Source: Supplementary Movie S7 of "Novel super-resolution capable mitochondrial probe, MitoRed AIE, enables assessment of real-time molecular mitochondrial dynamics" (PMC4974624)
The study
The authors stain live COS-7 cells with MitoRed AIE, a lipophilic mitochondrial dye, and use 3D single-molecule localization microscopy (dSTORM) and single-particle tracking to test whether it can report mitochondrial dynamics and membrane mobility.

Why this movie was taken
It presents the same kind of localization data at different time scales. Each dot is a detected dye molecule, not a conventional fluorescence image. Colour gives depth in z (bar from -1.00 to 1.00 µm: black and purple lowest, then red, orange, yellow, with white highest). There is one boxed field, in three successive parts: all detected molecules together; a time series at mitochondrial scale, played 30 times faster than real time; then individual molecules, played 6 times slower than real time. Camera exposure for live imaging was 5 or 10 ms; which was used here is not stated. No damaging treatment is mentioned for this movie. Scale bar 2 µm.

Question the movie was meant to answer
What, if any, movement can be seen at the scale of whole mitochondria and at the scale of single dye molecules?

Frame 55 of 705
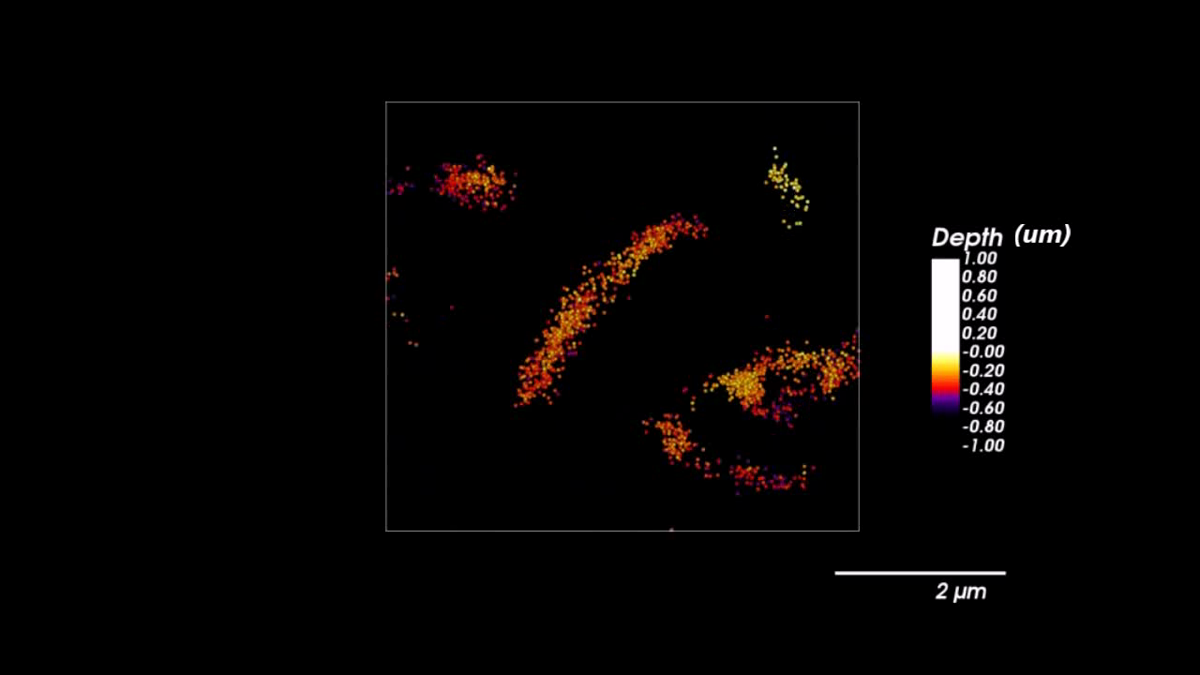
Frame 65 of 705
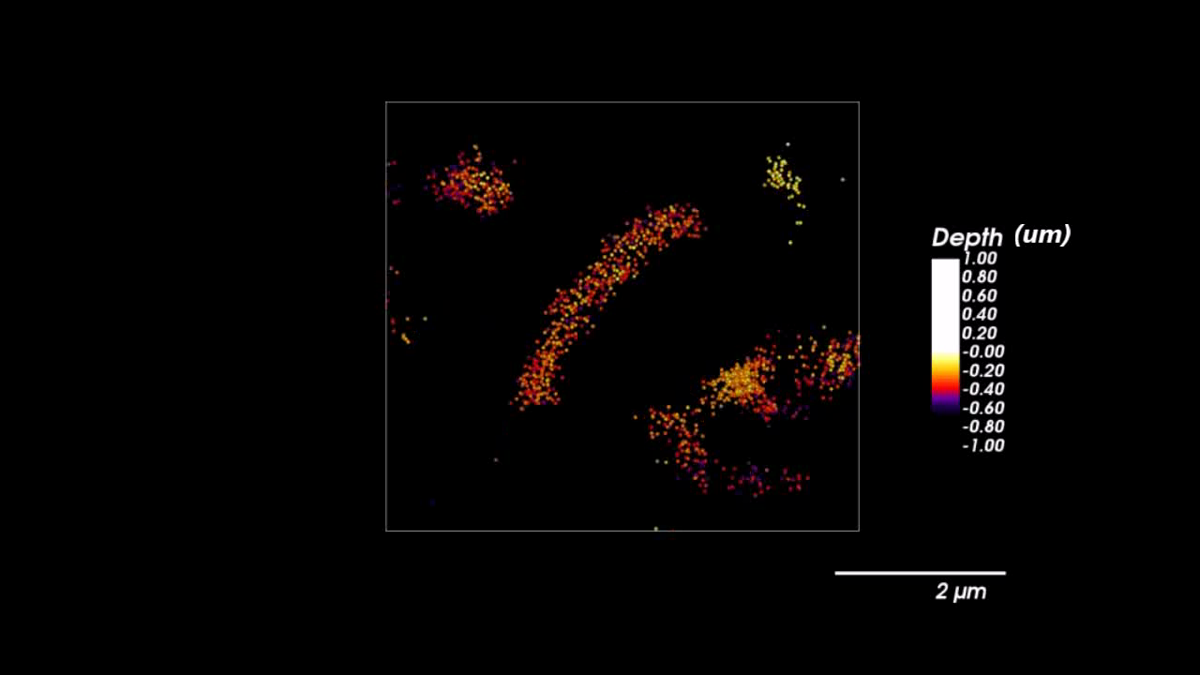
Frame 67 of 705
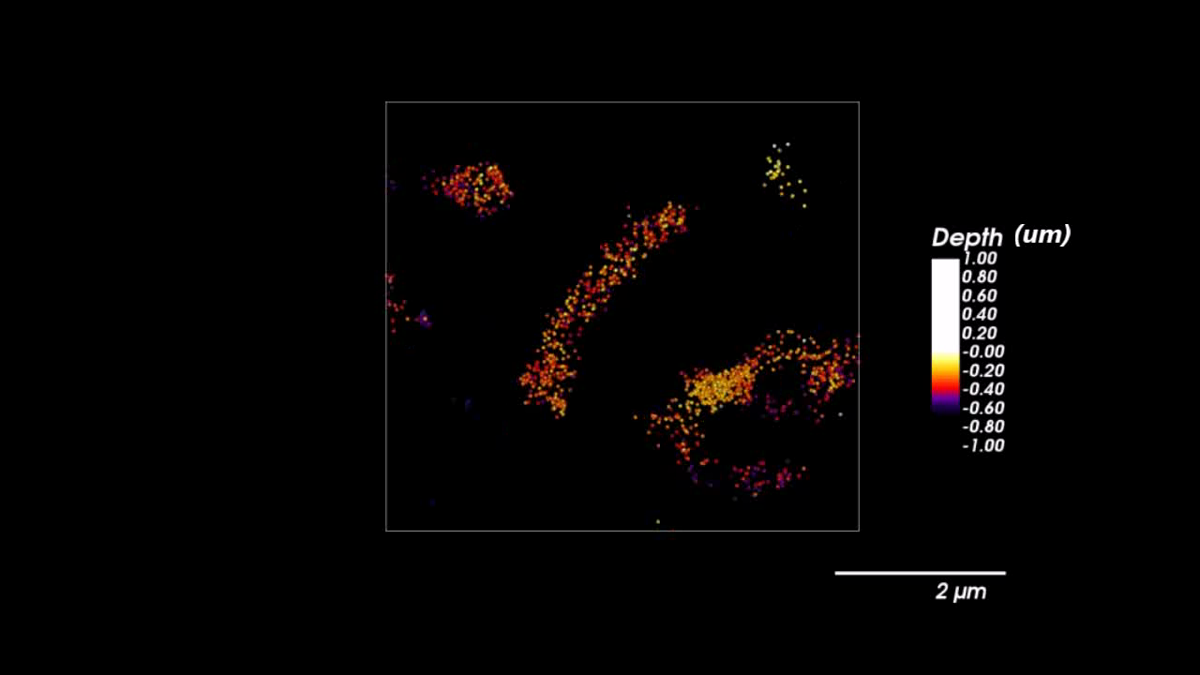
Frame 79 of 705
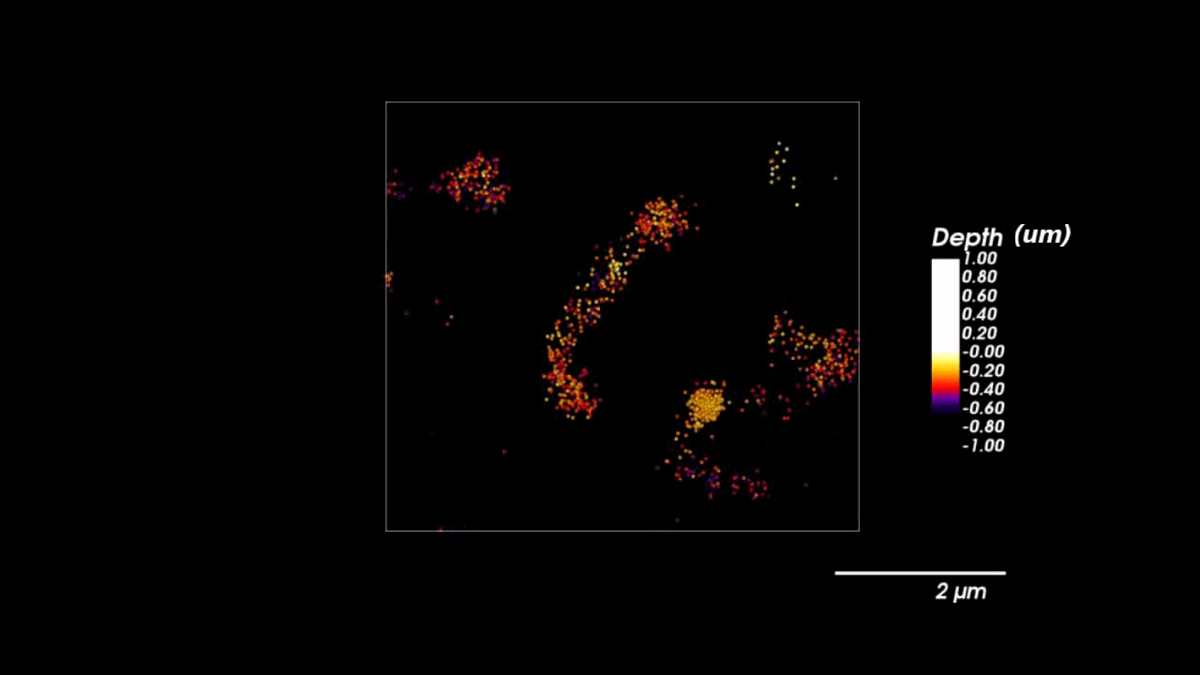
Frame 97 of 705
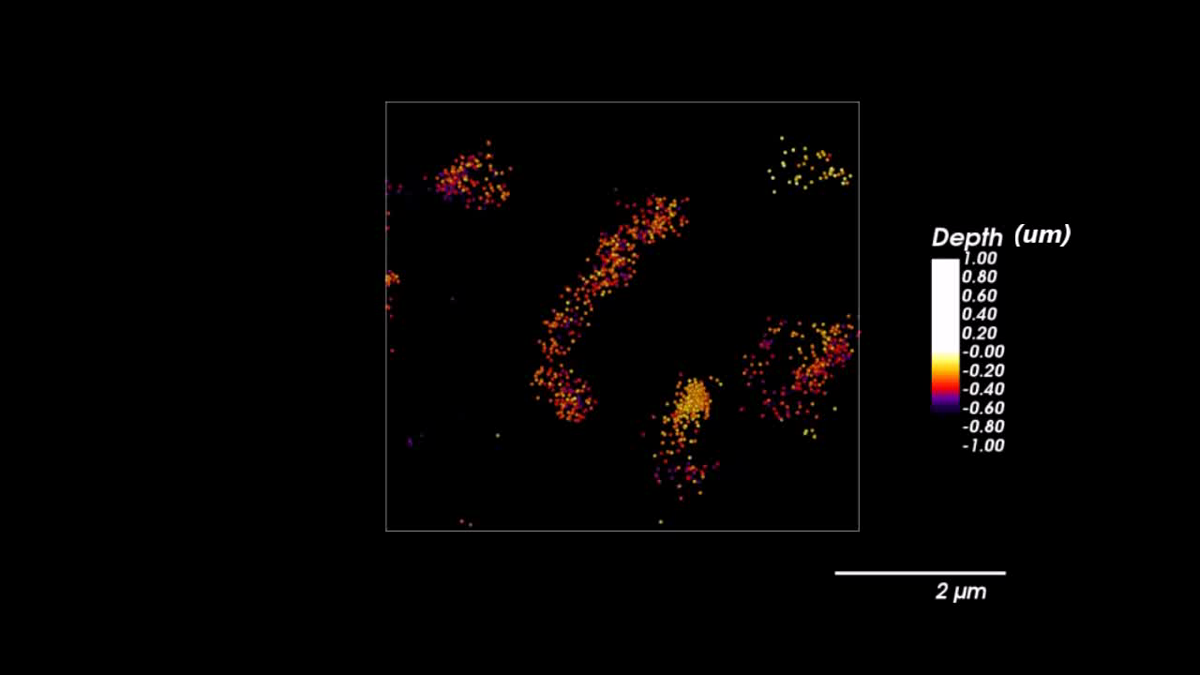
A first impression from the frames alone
A compact dye-rich membrane domain changes partner from one mitochondrion to its neighbour. Seen: a dense, shallow patch is continuous with the right-hand rim at 55-64. At 67 it bridges both organelles. At 79 it is a ball about 0.5 µm across, separated from the right-hand body by a sparse gap. By 97 a tapering trail joins it to the hook, and by 121 it has spread into the hook's column. A sparse line back toward the donor reappears around 95. Inference: this order is what fusion at the contact followed by fission on the donor side would give, moving a piece of membrane between mitochondria. Paired fusion and fission is known in other cells. Overlap at different depths, or a thin unsampled tether, would look similar.

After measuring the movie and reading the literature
A mitochondrial fragment appears to switch between neighbouring mitochondria
In one event in one recording, a half-micrometre dye-dense piece beside one mitochondrion comes to bridge a hook-shaped neighbour, loses its dense link with the first and blends into the hook, but the data cannot tell fusion and fission from contact or sliding along a thin link that was already there.

This is one event, in one pair of mitochondria, in one recording. Whether membranes fused and divided is untested: the raw localizations, a side view and a matrix marker are not available.

A ring-like body and a hook sit in the lower right of the field. At the start they are separated by a gap crossed by a sparse arc of dye localizations. The first reader saw a dense patch leave the ring and end on the hook. That order is in the pixels.

Each displayed state is about 10 s (inferred from Fig. 2B/C). At frame 57 a shallow dense arm about half a micrometre wide appears at the ring's left rim. In 5 of 5 states at 57-77 its largest gap to the ring is 12-94 nm, as in an intact mitochondrion nearby (24-118 nm). In 6 of 6 states at 81-105 that gap is 200-329 nm, while the gap to the hook is within the control range in 5 of 6 and then falls to 24 nm by 111-113. The domain travels about 0.7 µm.

Movie S2 is the same recording in another view. The hook-ring gap closes, a continuous bridge forms, and a gap opens at another site, on the ring side, leaving the arm on the hook. Movie S3's time colours put the bridge early. Neither is a replicate, and no second case was seen in S4, S6 or S8.

Several measurements speak against a simple transfer. The corridor already held localizations (2-3% against zero in an empty patch; Fig. 2B), and a thin line returns at 91-95, so a tubule may have joined the two throughout. Ring and hook are joined at control level on both sides in only three states. The domain appears with almost no loss from the ring, keeps a shallower colour than either body, and dims after 113, so a separate docked fragment or partial dye flicker is possible. Dye density is not a conserved tag: whole mitochondria become transiently dense in S8. The arm is later separated from the hook base again (341-353 nm at 167, 221 and 291).

I put a change of main association at 0.7, but new fusion with complete fission at only 0.33, about level with sliding along a persistent tubule.

The source text and the figure of this field do not describe the event. Fusion followed by fission within tens of seconds is known; PMC3359327 found it in about a quarter of sequential events in HeLa cells. What is left is a well-resolved single example in which one segment seems to change partner. Raw xyz data, or matrix photoactivation with an outer-membrane marker, would decide.

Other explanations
1. Redistribution along a persistent thin tubule (0.37). For: sparse dots in the corridor before the event and at 91-95, none in the empty patch (Fig. 2B). Against: link gaps of 165-576 nm before and 200-329 nm after, wider than the 24-118 nm intact control; a tubule too thin to be sampled would still look like this.
2. Contact or overlap of a separate small mitochondrion (0.22). For: shallower colour than both bodies; compact for 6 states (about 50-60 s); appears at 57 with almost no loss from the donor. Against: contiguous with the ring rim in 5 of 5 states at 57-77, and later continuous with the hook column (24 nm, intermediate colour 0.54 at 111-113). No xz view to decide.
3. Dye activation or density flicker (0.05 as sole cause). For: whole mitochondria become transiently dense in S8; hook clumps flare at 167 and 253; abrupt appearance at 57. Against: centre moves about 0.7 µm and the two gaps change in order.
4. Drift, focus, splice or display artefact (0.03). Against: the left mitochondrion stays connected in the same states; S2 shows the same order. Drift was not measured separately.

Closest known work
PMC3359327 (passages opened) is the nearest: in HeLa and MEF cells fusion followed by fission made up 0.24 of sequential events in intact HeLa, sampled every 15-20 s, and it cites an earlier kiss-and-run study. Same: two mitochondria join, then separate within tens of seconds. Differs: confocal, whole-cell statistics, photoactivated matrix protein to support mixing. Left as new here: only the geometry, one sub-micrometre segment that seems to change partner, seen in localization data. Not opened beyond the abstract or opening: PMC7478960 (dynamic tubulation), PMC10998583 (tail-autotomy fission), PMC3981180 (signals pass between contiguous mitochondria without matrix exchange). The live STORM study by Shim cited in the source was not found.

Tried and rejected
The first dot count locked onto the box border and was discarded. Checks cut off the field at x = 812, and their left-mitochondrion controls used wrong coordinates; redone in a check. Absolute z was not recoverable from the thin, compressed colour bar; only relative colour is used. Rotating S3 views superimpose all times and could not separate domain and hook in depth. Searches found no report of a single segment changing partner; they cover openly licensed titles and abstracts only.

